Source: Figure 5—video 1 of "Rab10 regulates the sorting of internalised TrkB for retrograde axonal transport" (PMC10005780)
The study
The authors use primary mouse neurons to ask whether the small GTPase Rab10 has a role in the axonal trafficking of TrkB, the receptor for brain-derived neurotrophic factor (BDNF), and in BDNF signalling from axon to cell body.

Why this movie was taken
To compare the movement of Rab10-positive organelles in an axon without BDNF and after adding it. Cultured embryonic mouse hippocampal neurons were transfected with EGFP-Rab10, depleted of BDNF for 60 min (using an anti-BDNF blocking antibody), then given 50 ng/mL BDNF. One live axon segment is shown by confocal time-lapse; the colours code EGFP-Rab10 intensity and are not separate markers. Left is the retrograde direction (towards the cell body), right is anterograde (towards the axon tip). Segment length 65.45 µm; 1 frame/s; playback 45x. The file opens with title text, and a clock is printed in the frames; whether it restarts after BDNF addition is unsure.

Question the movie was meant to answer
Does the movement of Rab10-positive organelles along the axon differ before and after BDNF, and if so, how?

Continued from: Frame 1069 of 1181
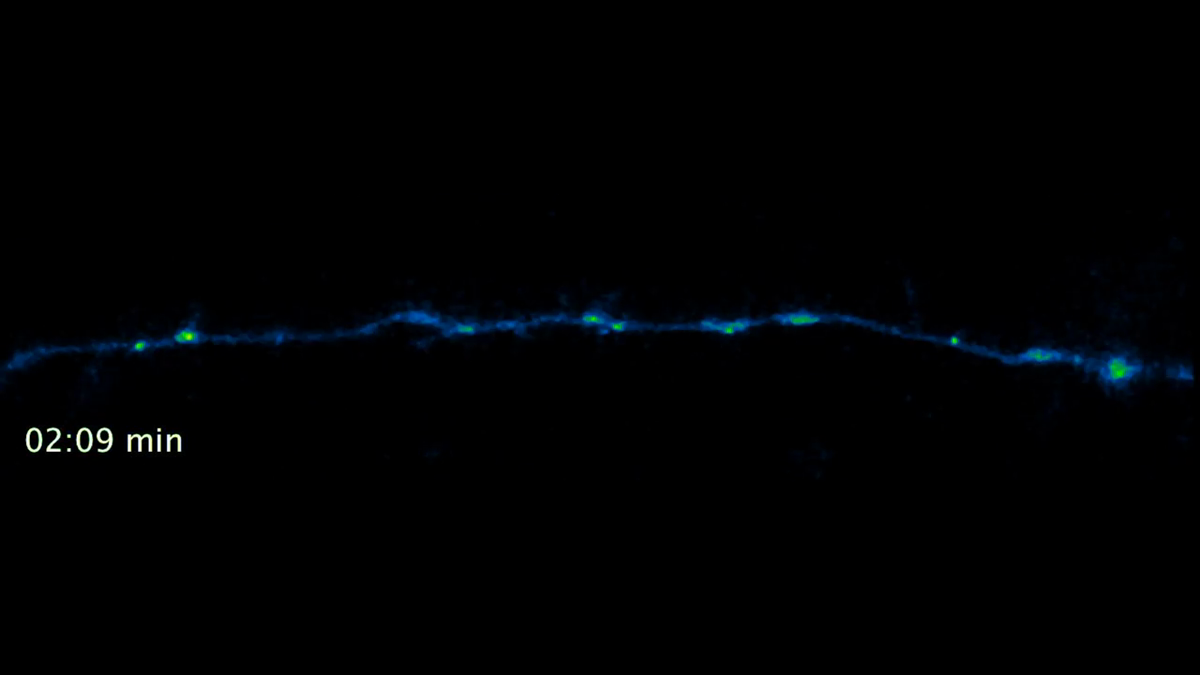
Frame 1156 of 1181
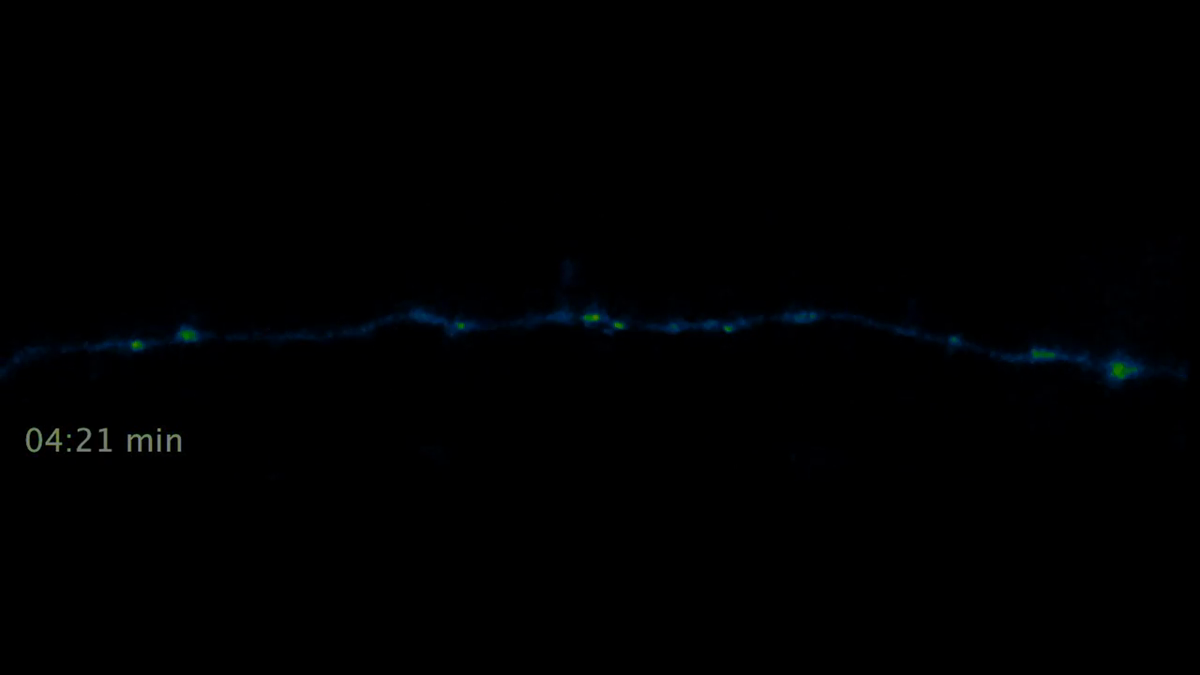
The axon again shows its outward phase as the BDNF recording repeats. A Rab10 carrier enters from the soma side at about 02:21, covers about 34 µm at roughly 1.1 µm/s, and disappears at the mid-axon pair by 02:51. A shorter outward run of about 7 µm follows at 03:21–03:33. These are the runs of the first showing, so they count once, but they stand against a baseline with almost no outward traffic. With plus-end-out microtubules, kinesin is the likely motor; what BDNF changed to favour it is not visible.

The brighter organelles keep their order and spacing to 04:21. The outermost site spreads to a haze at 02:51 and is compact by 03:15. The final overall dimming is the movie fading out, along with its clock, not Rab10 loss.

Between the mid-axon pair and the next site tipward, the faint foci at slightly different places trace one small membrane that creeps about 2 µm somaward from about 03:35 and is paused by 04:10–04:21.

The axon edge stays active: a process near the cell-body end, clear at 02:30, is lost by 03:36, and one about 2.5 µm long stands beside the mid-axon pair at 04:21. Both are filopodium-like, as before BDNF. BDNF thus leaves the parked stores in place while a small mobile pool heads outward.

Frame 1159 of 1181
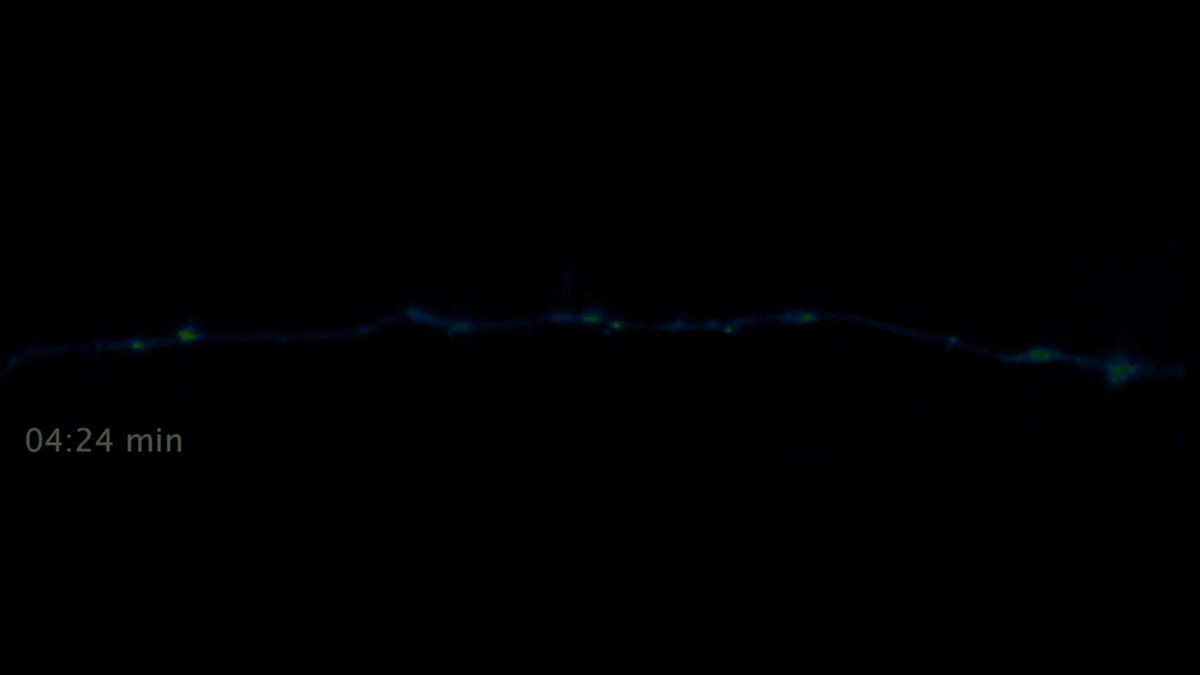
The axon ends the visible record with its larger Rab10 organelles still parked, and 3 s of a fading picture cannot show a run. The small focus between the mid-axon pair and the next site tipward stays in place from 04:21 to 04:24. It is paused between the slow somaward creep that brought it there and the tipward return seen in the earlier showing, as expected of a membrane held by opposing motors.

The next site tipward gathers from a haze into a clearer focus even as the movie fades out, so its signal rises relative to its neighbours. The small focus somaward of it remains, so that membrane did not supply the gain. Meanwhile, the tipward focus in the bend softens to a haze in place. Local membrane shifts, focus or Rab10 exchange could explain both, as at baseline. The process beside the mid-axon pair persists.

Neither change is directional. The case for a BDNF response rests on the outward runs in the later part of the recording, not on these last seconds or on the parked stores.

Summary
Rab10 marks membranes that kinesins can carry toward the axon tip and dynein toward the cell body. This axon holds most of its bright Rab10 in parked stores: the cell-body-end spot, mid-axon pair and tip-side sites keep their order and spacing throughout, apart from small shared drift. A dimmer population moves between them.

Each phase is one recording of about five minutes shown twice; the clock resets at frames 541 and 983 are replays. During BDNF depletion the moving organelles ran almost only toward the soma. The clearest covered about 36 µm at 01:15–02:27, averaging 0.5 µm/s; fainter runs followed, and Rab10 in the bend shifted about 2.6 µm somaward. The clearest outward move was a step of about 1.3 µm near the start.

BDNF was announced at frame 724. In the first minute afterwards a carrier still ran about 17 µm somaward. From about 02:20, outward runs dominated: about 34 µm at 1.1 µm/s, 7 µm, and 19 µm at 0.5 µm/s. Rab10 also rose and fell in place, partly from focus, and filopodium-like processes came and went in both phases.

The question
Yes, in this axon the movement differs, mainly in direction. Before BDNF, the dim mobile Rab10 organelles travelled retrogradely (frames 397–445, replayed at 575–622). After BDNF, one early retrograde run (frames 790–822) was followed by mostly anterograde runs (frames 877–897, 917–925 and 948–975). The parked majority was not visibly released, so BDNF appears to turn a small mobile pool toward the axon tip rather than empty the stores. That does not fit the simple prediction that Rab10 organelles join TrkB and leave for the soma.

The limits are real: one axon, a handful of runs, no vehicle control, and an unknown delay between ligand and recording. Motors and TrkB are not labelled. Kymographs from many axons, with vehicle and TrkB blockade, would decide whether the shift is general and caused by BDNF.

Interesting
1. The outward carrier at 02:21–02:51 is lost at the mid-axon pair, a parked store. It may dock or merge there. In a companion movie of Rab10 10 min after BDNF, a moving organelle passes a stationary one and, by its legend, partly merges with it, so stores and carriers could exchange membrane. Confidence in a merger here is low. Photoactivating Rab10 in one carrier would test it.

2. The membrane about 2.5 µm somaward of the cell-body-end spot is briefly compact at the start, hazy for the rest of baseline (typically about twice the shaft signal), and compact throughout the BDNF recording (about nine times). It brightened or arrived during the unseen gap. BDNF might promote local Rab10 loading or organelle capture, but an unrelated arrival could do the same. Z-stacks, a vehicle control and labelled TrkB would help.

3. After BDNF, a small membrane between the mid-axon pair and the next site tipward moves about 2 µm somaward, pauses, and returns by 04:50. Such a reversal suggests opposing motors on one Rab10 organelle, whose balance BDNF might tip outward. The movement is fairly clear; the mechanism is a guess. Inhibiting dynein or kinesin-1 during every-second imaging would test it.

